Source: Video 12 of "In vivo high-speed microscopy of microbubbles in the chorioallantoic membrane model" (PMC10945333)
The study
The authors inject Definity microbubbles (an ultrasound contrast agent) into veins of the chorioallantoic membrane of living duck embryos grown outside the shell. They apply a single 5 ms, roughly 1 MHz ultrasound pulse (0.5-3.5 MPa across the study) and film how bubbles, vessels and blood behave.

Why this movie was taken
It is one of the single-vessel examples. It is a single brightfield panel with no fluorescent markers; grey levels are transmitted light. The paper describes such views as a vessel with a visible boundary and red blood cells inside. The printed clock runs from -6.1 to +32.2 ms over 384 frames, about 0.1 ms apart, matching the 10,000 frames/s camera (40x objective, 2 µs shutter). Time zero is probably pulse onset. Unsure: the Video 12 legend states a 60 frames/s camera and a minute timescale, which does not fit this clock, so the legend may not describe this file. Pressure, vessel diameter and scale are not given.

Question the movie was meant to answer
Does anything change in the vessel, its contents or its surroundings around the ultrasound pulse, and if so when and where?

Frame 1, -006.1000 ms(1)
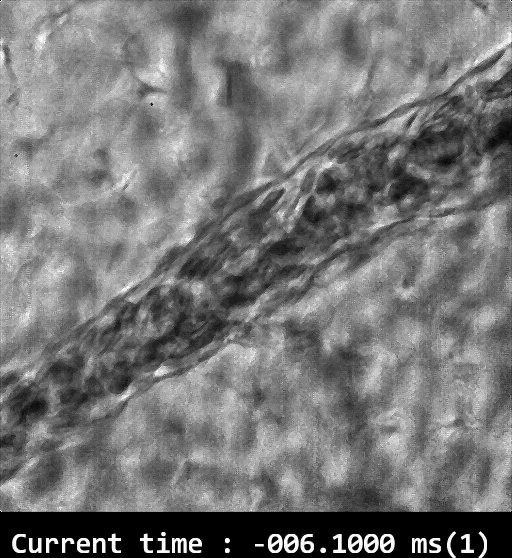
A small vessel of the duck embryo's chorioallantoic membrane, the respiratory organ that exchanges gas through the shell, carries blood through soft stroma. Its wall is thin, probably endothelium with a sparse supporting coat, and appears as a continuous fine boundary on both sides. Inside, red cells are so crowded that they overlap through the depth of the lumen, darkened by haemoglobin absorption and by refraction at their surfaces. Bird red cells are nucleated, flexible ovals; several here look slender, probably discs seen edge-on or aligned by shear. Clearer pockets beside the wall are probably plasma, where cells are sparser. The mottled surroundings are likely stromal cells and out-of-focus capillaries.

The experiment asks what a brief ultrasound pulse does when microbubbles share this lumen. In other work, driven bubbles expand and collapse within microseconds, pushing fluid, displacing red cells and straining or puncturing endothelium; acoustic radiation force can also move bubbles and blood.

At 6.1 ms before time zero, the vessel appears intact: neither wall shows a gap, and no red cells are evident spilling into the stroma. I cannot identify a microbubble, though micrometre-sized ones could hide among the cells. Flow cannot be judged from one frame.

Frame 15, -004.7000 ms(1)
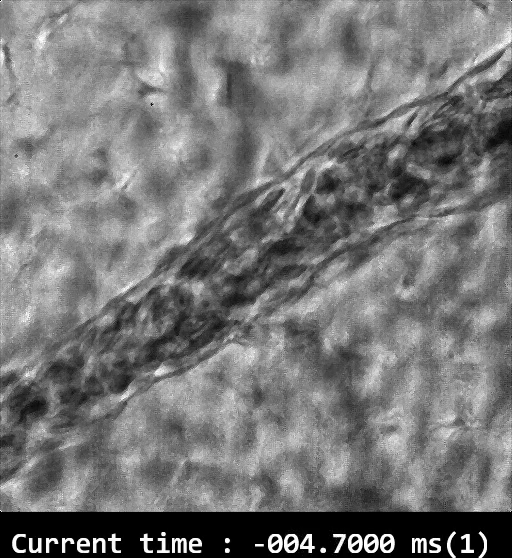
The vessel and its blood stay essentially as they were over these 1.4 ms of baseline. The slender red cells and the plasma gap beside them near one wall keep their places, both walls hold their course, and the stroma shows only brightness flicker between frames, probably from the illumination, rather than tissue movement.

This does not mean the blood has stopped. Blood moving at a typical small-vessel speed of about 0.5 mm/s would advance only about 0.7 µm in this time, far less than the length of an avian red cell (roughly 12 µm in related birds). Slow flow and true stasis therefore look alike here, although fast flow of several millimetres per second is unlikely, since it should have carried these cells along visibly. The heartbeat, lasting hundreds of milliseconds, is also effectively frozen on this scale. Any abrupt shift of cells or wall around time zero would thus stand out against a nearly still background.

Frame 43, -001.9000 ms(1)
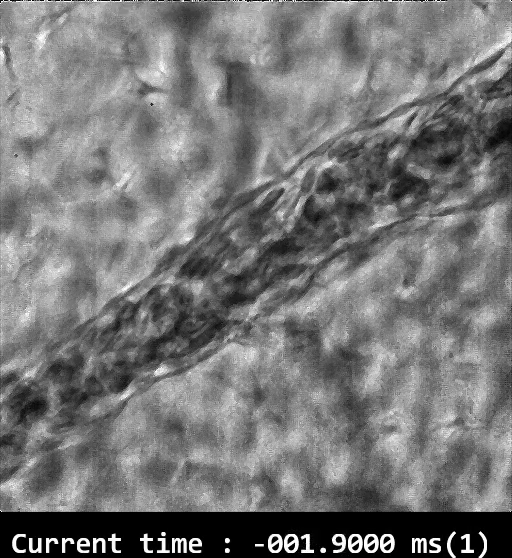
The vessel and its blood remain at rest on this timescale, now for another 2.8 ms and still before time zero. The packed red cells keep the same neighbours: the slender cells by one wall, the dark cluster further along and the plasma pockets against the opposite wall all hold position. Both wall lines keep their course and spacing, so the vessel is neither dilating nor narrowing measurably.

The longer wait tightens the limit on flow. If these cells are about 12 µm long, a shift of even a tenth of that length should be noticeable, so the cells in focus are probably moving slower than about 0.4 mm/s. That fits sluggish venous or small-vessel flow, the low point of a pulse, or stasis, and the frames cannot separate these. Cells out of focus could be moving differently. No microbubble can be identified yet, and the wall still appears continuous.

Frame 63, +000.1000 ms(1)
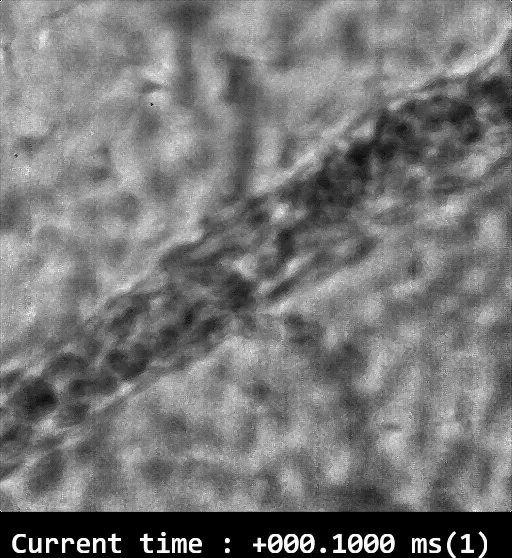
Ultrasound sets off a large bubble event inside the vessel at time zero. Red cells and walls hold still through -0.1 ms. In the single frame at 0.0 ms an opaque dark body, roughly 40 µm across on a scale set by vessels of stated diameter in the study's other movies, fills the far part of the wider stretch and runs out of view; by +0.1 ms it is gone. It is most likely one or more expanded microbubbles, since gas blocks transmitted light and red cells could hardly pack and disperse that fast. Two companion movies show similar dark bodies at the same clock time. Its margin reaches past the former upper wall line, so the wall was probably stretched, as bubbles do in other microvessels (PMC11798480).

The blood is thrown about with it. Between 0.0 and +0.1 ms cells on both sides converge on the middle of the vessel at some tens of mm/s. The dark column in the wider stretch thins against the upper wall, leaving a pale strip beside the lower wall, either plasma or wall drawn inward. All outlines soften at 0.0 ms, so a tear cannot be excluded, but no red cells are clearly outside.

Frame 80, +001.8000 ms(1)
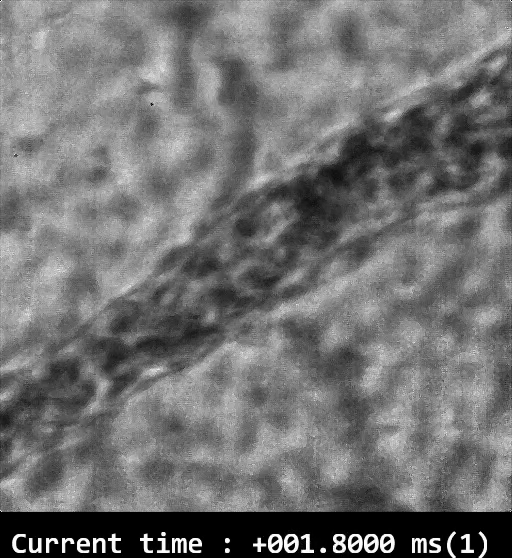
Blood rushes back into the thinned stretch from both ends, fast at first and then more gently. Red cells of the narrower end run toward the wider stretch while cells at the far, wider end run the opposite way, so two streams meet in between. Narrower-end cells move at roughly 20 mm/s around +0.2 to +0.4 ms and about 10 mm/s near +1.5 ms; far-end cells slow even more, from some 50 mm/s to about 5 mm/s. The dark cluster along the upper wall lies near the meeting zone, so it only creeps toward the narrower end.

The pale strip beside the lower wall fills with cells and that wall becomes traceable again by about +1 ms, which suggests it was displaced or hidden rather than torn. A clearer gap among the far-end cells around +0.7 to +1.2 ms is carried along and partly filled; it could be plasma or a small bubble.

The large dark body does not reappear. Refilling of the space left by the collapsed bubbles, with elastic recoil of the wall, probably starts the flow; radiation force or bubbles outside the view may add to it while the pulse is on. No red cells are visibly escaping, although small pores would go unseen.

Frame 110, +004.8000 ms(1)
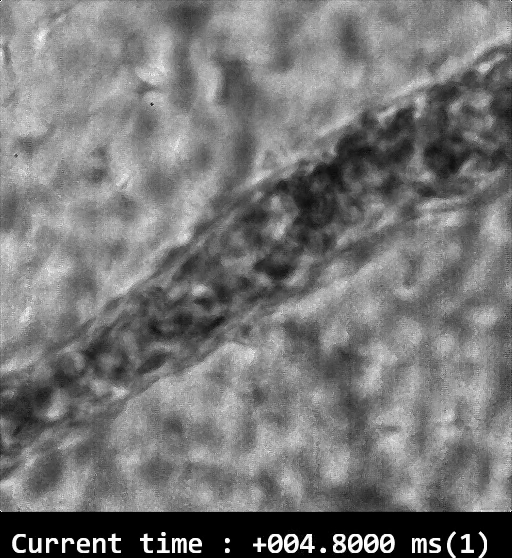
The two streams of red cells keep converging on the wider stretch while the pulse is probably still on, and both are slowing. Cells of the narrower end advance by more than a cell length in these 3 ms, falling from roughly 7 to 4 mm/s on the borrowed scale. Cells at the far, wider end move the opposite way by about two-thirds of a cell length, mostly in the first half of the interval, and cells where the streams meet hardly move. Opposed flows that fade together are not ordinary flow along a vessel; they look like a local segment being refilled from both sides.

Red cells turn or change depth as they travel. Near the narrower end a ring-like profile is distinct at +2.3 to +2.8 ms, blurs by +3.3 ms, and rounded outlines reappear there by about +3.8 ms, while the nearby wall stays equally soft throughout.

Among the far-end cells a narrow pale seam across the lumen becomes clear from about +3.3 to +3.8 ms and splits the packed cells. It is probably plasma, though a bubble could hide there. No wall gap or escaped cells are visible.

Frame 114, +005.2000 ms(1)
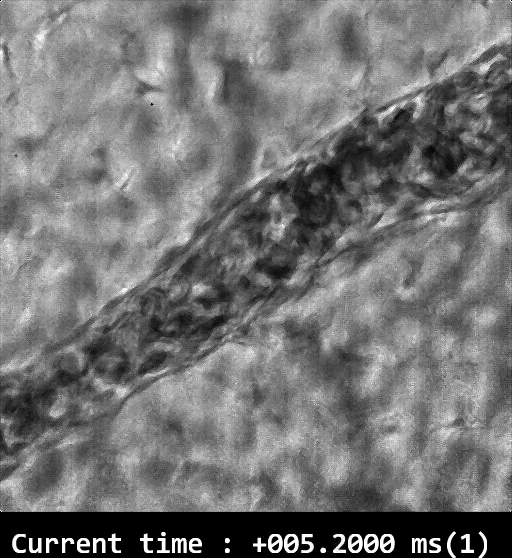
The ultrasound drive most likely ends here: between +4.9 and +5.0 ms the walls, red cells and stroma all sharpen together, as a 5 ms pulse starting at time zero predicts. Much of the softness during the pulse was therefore probably ultrasound-frequency vibration, or sound bending the light, within each exposure. The blood does not respond to the switch: narrower-end cells keep advancing at 2 to 3 mm/s and far-end cells keep moving against them, so the remaining flow no longer needs the sound.

The vessel can now be compared with its resting shape. In the wider stretch the upper wall lies about 4 to 6 µm farther out than before the pulse, roughly a tenth of the width, while the narrower end has changed by less than about 1 µm. This probably means the segment was stretched or overfilled; a different depth coming into focus could explain part of it, but would not obviously spare the narrower end.

The pale seam among the far-end cells becomes harder to trace, so it may have been partly optical. The lower wall resolves into several fine parallel lines, probably endothelium and its supporting coat. Both walls look continuous, with no evident escaped cells.

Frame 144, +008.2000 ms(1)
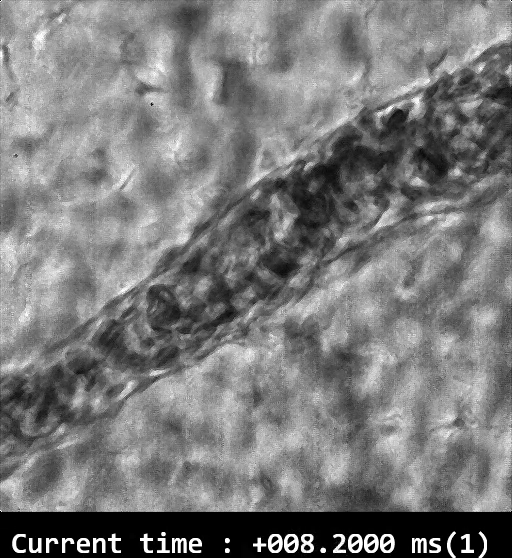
The two streams of red cells keep converging after the drive has probably ended, still slowing. Near the narrower end the cells advance toward the wider stretch by about half to two-thirds of a cell length in 3 ms, roughly 2 to 3 mm/s at the entrance and less farther in. Cells at the far, wider end move the other way by about a third of a cell length, near 1.4 mm/s. Between them the cells hardly move, so blood is collecting in the wider stretch rather than passing through it.

The upper wall there creeps outward by about half a micrometre over the interval while the narrower end stays put, which fits a segment still being filled. Viscosity should stop fluid in a vessel this small well within a millisecond, so something must still drive it: probably elastic recoil and pressure evening out along the stretched vessel and network, or surviving bubbles out of view.

An arched profile near the upper wall closes into a dark, rounded form between about +6.2 and +7.7 ms, perhaps a cell folding or tumbling, or several overlapping. No wall gap or escaped cells are evident.

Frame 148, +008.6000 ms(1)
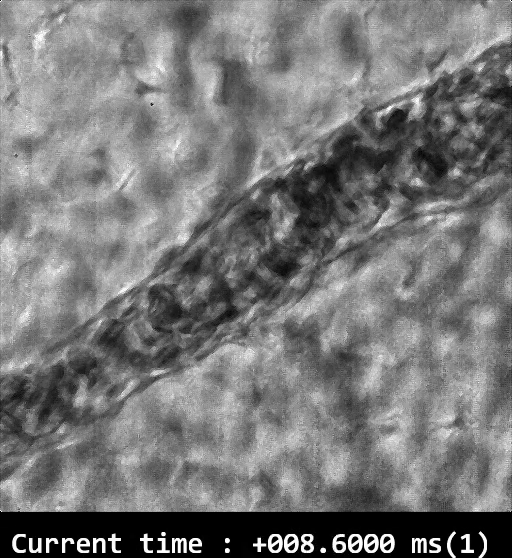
The blood and vessel hardly change over this 0.4 ms, as expected if the red cells are still drifting at the rates just seen. At 2 to 2.5 mm/s a narrower-end cell advances only about 1 µm, under a tenth of its length, and the far-end cells still edge the opposite way by less. The dark rounded profile near the upper wall, the curved cells beside it and the packed cells of the wider stretch all keep their neighbours. Cell outlines and the pale pocket at the narrower end alter slightly, which fits continued drift or tumbling, and the interval is too short to show the slowing.

Both walls hold their course to within this short time, and the stroma only flickers in brightness without shifting. Nothing here suggests a sudden late bubble expansion or collapse large enough to displace cells, and no red cells are evident outside the vessel.

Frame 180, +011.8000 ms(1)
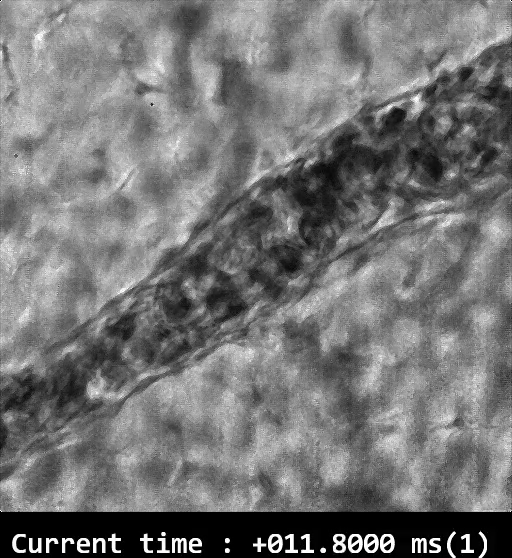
The red cells are still converging almost 7 ms after the pulse probably ended, but more slowly. Near the narrower end they advance toward the wider stretch at about 2 mm/s; the dark rounded profile by the upper wall, farther in, goes about a third of a cell length in 3.2 ms, little more than 1 mm/s. Cells at the far, wider end still move the opposite way, now at about 0.6 mm/s, less than half their speed a few milliseconds ago. Cells between the streams barely advance.

The upper wall of the wider stretch moves outward by about another half micrometre, so the incoming blood is probably being stored by stretching of that segment. The narrower end keeps its width.

The pale arch beside the rounded profile breaks up by about +10.2 ms as neighbouring cells shift or turn across it. The pale pocket there spreads along the lower wall into a bent, brighter gap between about +9.7 and +10.7 ms, then edges the same way. It is probably plasma left as cells separate from the wall; its irregular outline does not suggest a free bubble, though one is not excluded. Both walls look continuous, with no evident escaped cells.

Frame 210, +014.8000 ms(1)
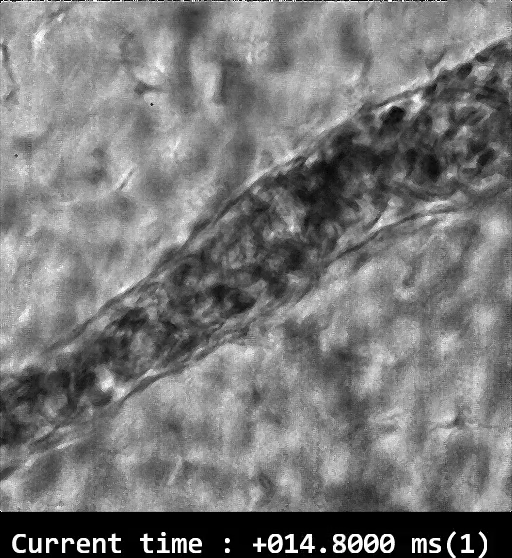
The drift of the red cells is clearly dying away almost 10 ms after the drive probably ended. The plasma pocket, the dark cluster above it and their neighbours still advance toward the wider stretch, by about a third to half a cell length in 3 ms, near 1.5 mm/s, against 2 to 3 mm/s just after the pulse. The opposing drift of the far-end cells has nearly stopped, at about 0.3 mm/s, while cells in the middle of the wider stretch begin to edge forward. A decay over many milliseconds fits slow relaxation of the stretched wall and of pressure in the network better than a steady heart-driven flow.

The upper wall of the wider stretch still creeps outward, now by only a few tenths of a micrometre, so the filling and the stretching fade together.

Cells also turn or change depth as they drift. The dark rounded profile by the upper wall pales and breaks up after about +13.3 ms, while a small dark profile emerges below the plasma pocket, against the lower wall. Both wall lines stay continuous, and no red cells are evident outside.

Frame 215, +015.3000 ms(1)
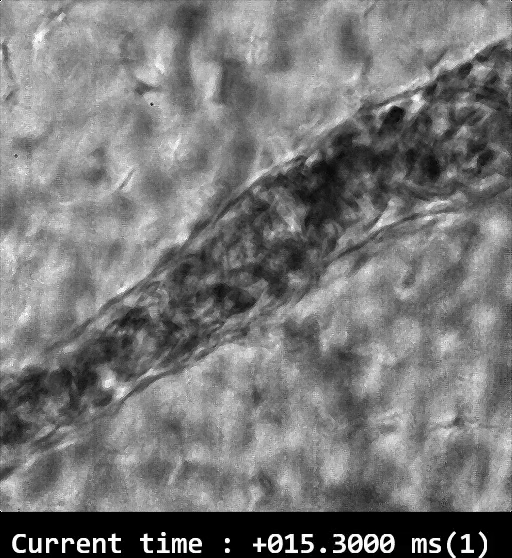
The blood and vessel barely change over this 0.5 ms, which fits the fading drift already under way. At about 1.5 mm/s, red cells in the narrower end would advance only some 0.7 µm, around 6% of the assumed cell length, so this interval alone cannot show the slowing. The packed cells of the wider stretch, including the dark rounded cell by the upper wall, keep their places and neighbours.

The one local change is at the narrower end, where the pale plasma pocket becomes slightly more compact as the dark profiles around it shift, probably because cells are turning or sliding across its edge. Its gradual change gives no sign of a bubble suddenly expanding or collapsing.

The stroma beside the upper wall only flickers in brightness, with its fine fibre-like streak fixed in place, so the tissue is not moving measurably in this short time. Both walls remain continuous, with no evident escaped red cells.

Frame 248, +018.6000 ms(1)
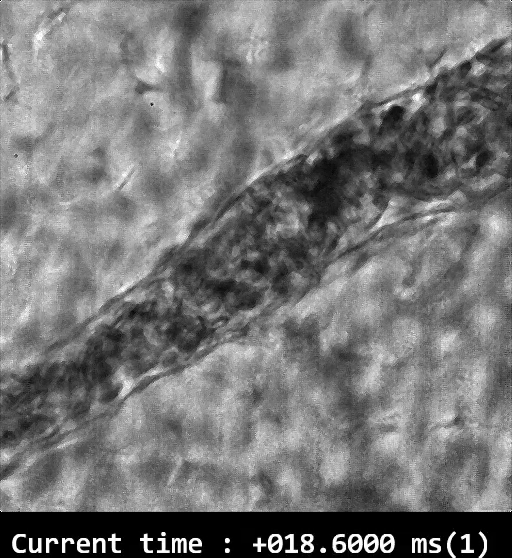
The red cells of the narrower end keep drifting toward the wider stretch more than 13 ms after the drive probably ended, ever more slowly. Cells near the entrance advance by about half a cell length in 3.3 ms and those farther in by about a third, near 1.4 mm/s overall. The plasma pocket moves more slowly, its two lobes merging by about +16.9 ms into a wedge against the lower wall, while a rounded dark profile, probably a red cell, advances behind it. Cells nearest the wall are probably slowed by drag.

In the middle of the wider stretch the cells edge the same way at only about 0.3 mm/s, and the counter-drift from the far end is almost spent. More blood therefore still enters the segment than crosses it. The upper wall there is still creeping outward by perhaps 0.3 µm, and this widening, with some unseen widening in depth, probably takes up much of the difference; flow at another depth or through a hidden branch could take the rest.

Both walls remain continuous, with no evident escaped cells.

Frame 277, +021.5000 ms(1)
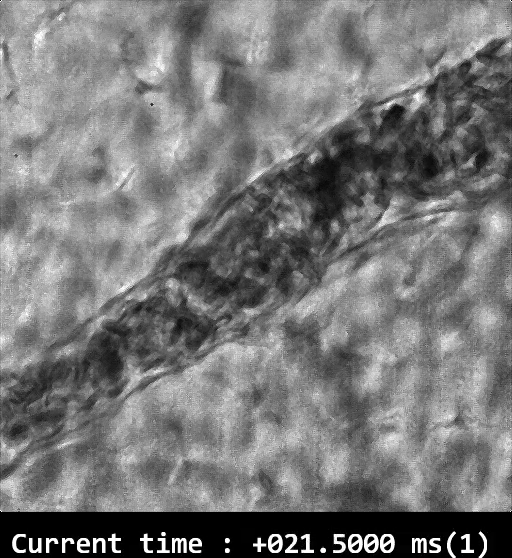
The red cells of the narrower end are still creeping toward the wider stretch, more than 16 ms after the drive probably ended, at about 1.3 mm/s and slowing. The dark mass behind the plasma pocket advances by about a third of a cell length in 2.9 ms, the cluster ahead of it by somewhat less, and the cells in the middle of the wider stretch by about a tenth. The counter-drift at the far end has all but stopped. The mass also becomes darker and more compact, and the pocket shrinks against the lower wall. This fits cells closing up on slower ones ahead, although overlap at another depth would look similar.

A pale seam between the leading cluster and the slow cells beyond stays open and becomes clearer, so these cells are not visibly jamming together there; plasma probably fills it. Beside the upper wall, a slender dark profile sharpens as it advances, perhaps a red cell turning edge-on.

The upper wall of the wider stretch has almost stopped moving outward, and the stroma holds position, with no evident escaped cells.

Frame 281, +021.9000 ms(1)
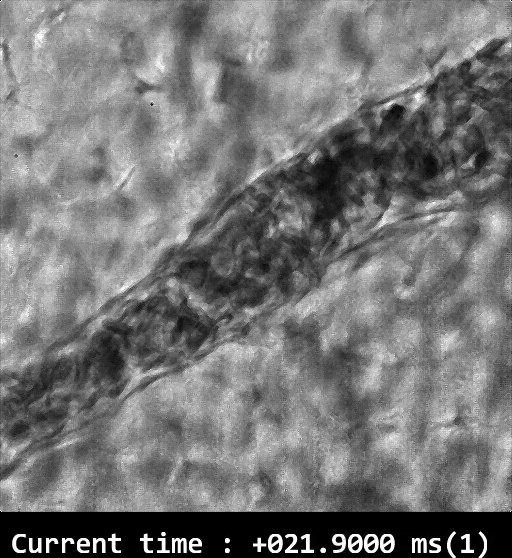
The blood and vessel barely change over this 0.4 ms, as slow drift predicts: at about 1 mm/s, red cells in the narrower end would advance only some 0.4 µm. The dark mass behind the plasma pocket, the cluster ahead of it and the pale seam all keep their arrangement, so this interval cannot show whether the drift is decaying or the cells are still closing up.

Just beyond the seam, a pale, rounded outline becomes slightly easier to see among the nearly still cells. It is probably a red cell seen face-on or coming into better focus. A microbubble could also look round, but the outline neither grows nor pushes its neighbours aside, so nothing marks it as one.

The stroma flickers in brightness while its fine streak stays fixed, so no tissue recoil is measurable. Both walls remain continuous, with no evident escaped red cells.

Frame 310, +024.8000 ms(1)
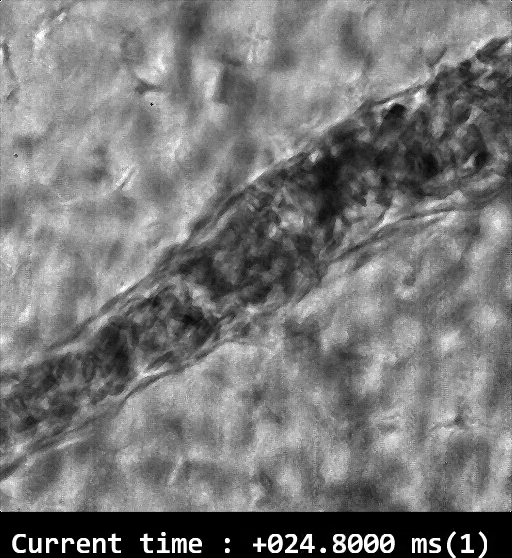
The red cells of the narrower end keep closing up on slower cells ahead, almost 20 ms after the drive probably ended, while the whole drift goes on fading. The dark mass behind the plasma pocket advances by about a third of a cell length in 2.9 ms and a small dark cell well behind it by slightly more, some 1.3 to 1.6 mm/s for these two and little over 1 mm/s on average in this end of the vessel. The cluster ahead shifts by about a fifth of a cell length, so the space between narrows and the pocket shrinks against the lower wall. Plasma is probably being squeezed out between the cells or along other depths, because the upper wall of the wider stretch has now almost stopped moving outward.

The pale seam ahead of the cluster persists, and cells beyond it move only about a tenth of a cell length. The rounded outline there fades into its neighbours without displacing them, which fits a red cell turning or leaving focus better than a bubble.

The stroma holds position, with no evident escaped cells.

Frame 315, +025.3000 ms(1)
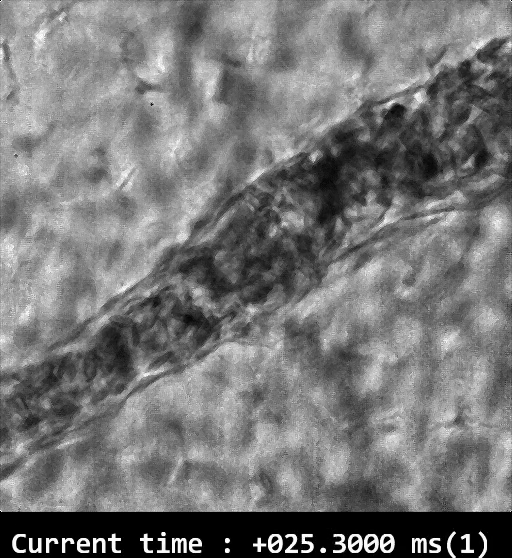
The blood and vessel hardly change over this 0.5 ms, which is what the slow drift predicts: at about 1 mm/s, red cells in the narrower end would advance only some 0.5 µm, about 4% of the assumed cell length. The dark mass behind the plasma pocket and the slower cluster ahead keep their order, so the interval is too short to show whether the cells are still closing up or the drift is decaying.

The pale seam ahead of the cluster stays open but looks slightly more broken, probably because red cells along its edges are turning or shifting in depth. Nothing there expands or pushes neighbouring cells aside, so a bubble is not indicated.

The stroma beside the upper wall only flickers in brightness while its fine streak stays fixed, so the tissue shows no measurable recoil 20 ms after the drive probably ended. Both walls remain continuous, with no evident escaped red cells.

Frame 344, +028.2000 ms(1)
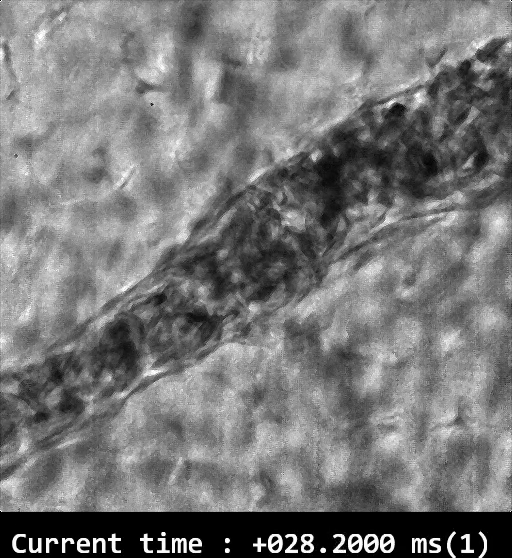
The red cells in the narrower end are still creeping toward the wider stretch 23 ms after the drive probably ended, and the slowing now shows along the whole queue. The small dark cell and its larger neighbour well behind the plasma pocket advance by about a quarter of a cell length in 2.9 ms, near 1 mm/s on the assumed cell size, and the dark mass ahead by only slightly less; both went about a third or more in the previous 2.9 ms. Cells that slow together suggest that whatever drives them is running down, rather than a jam spreading backward.

The cluster ahead shifts slightly, and curved outlines within it become clearer, probably overlapping cells turning into focus. Cells in the middle of the wider stretch edge the same way at about 0.3 mm/s, so part of the drift may now pass through them, while those at the far end are nearly still.

The plasma pocket persists as a small wedge against the lower wall. Both walls hold position, with no evident escaped cells.

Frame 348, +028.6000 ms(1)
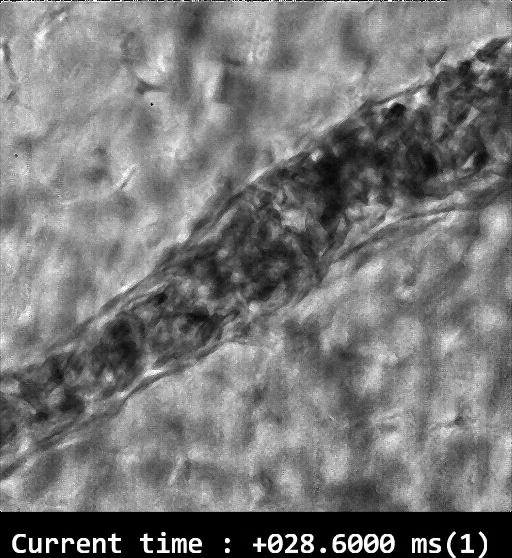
The blood and vessel show no clear change over this 0.4 ms, as expected for cells drifting at about 1 mm/s or less: that is at most some 0.4 µm, a few percent of the assumed cell length. The small dark cell and its neighbour at the narrower end, the dark mass ahead of them and the plasma wedge by the lower wall all keep their order, so this interval cannot show whether the queue is still closing up. The packed cells of the wider stretch also hold their places, with no sudden displacement of the kind a bubble expanding or collapsing among them might cause.

The stroma beside the upper wall changes only in brightness, from flicker, while its fine streak and dark cell-like profiles stay fixed, so the tissue is not measurably recoiling. Both walls remain continuous, with no evident escaped red cells, although plasma leaking through small pores would be invisible without a tracer.

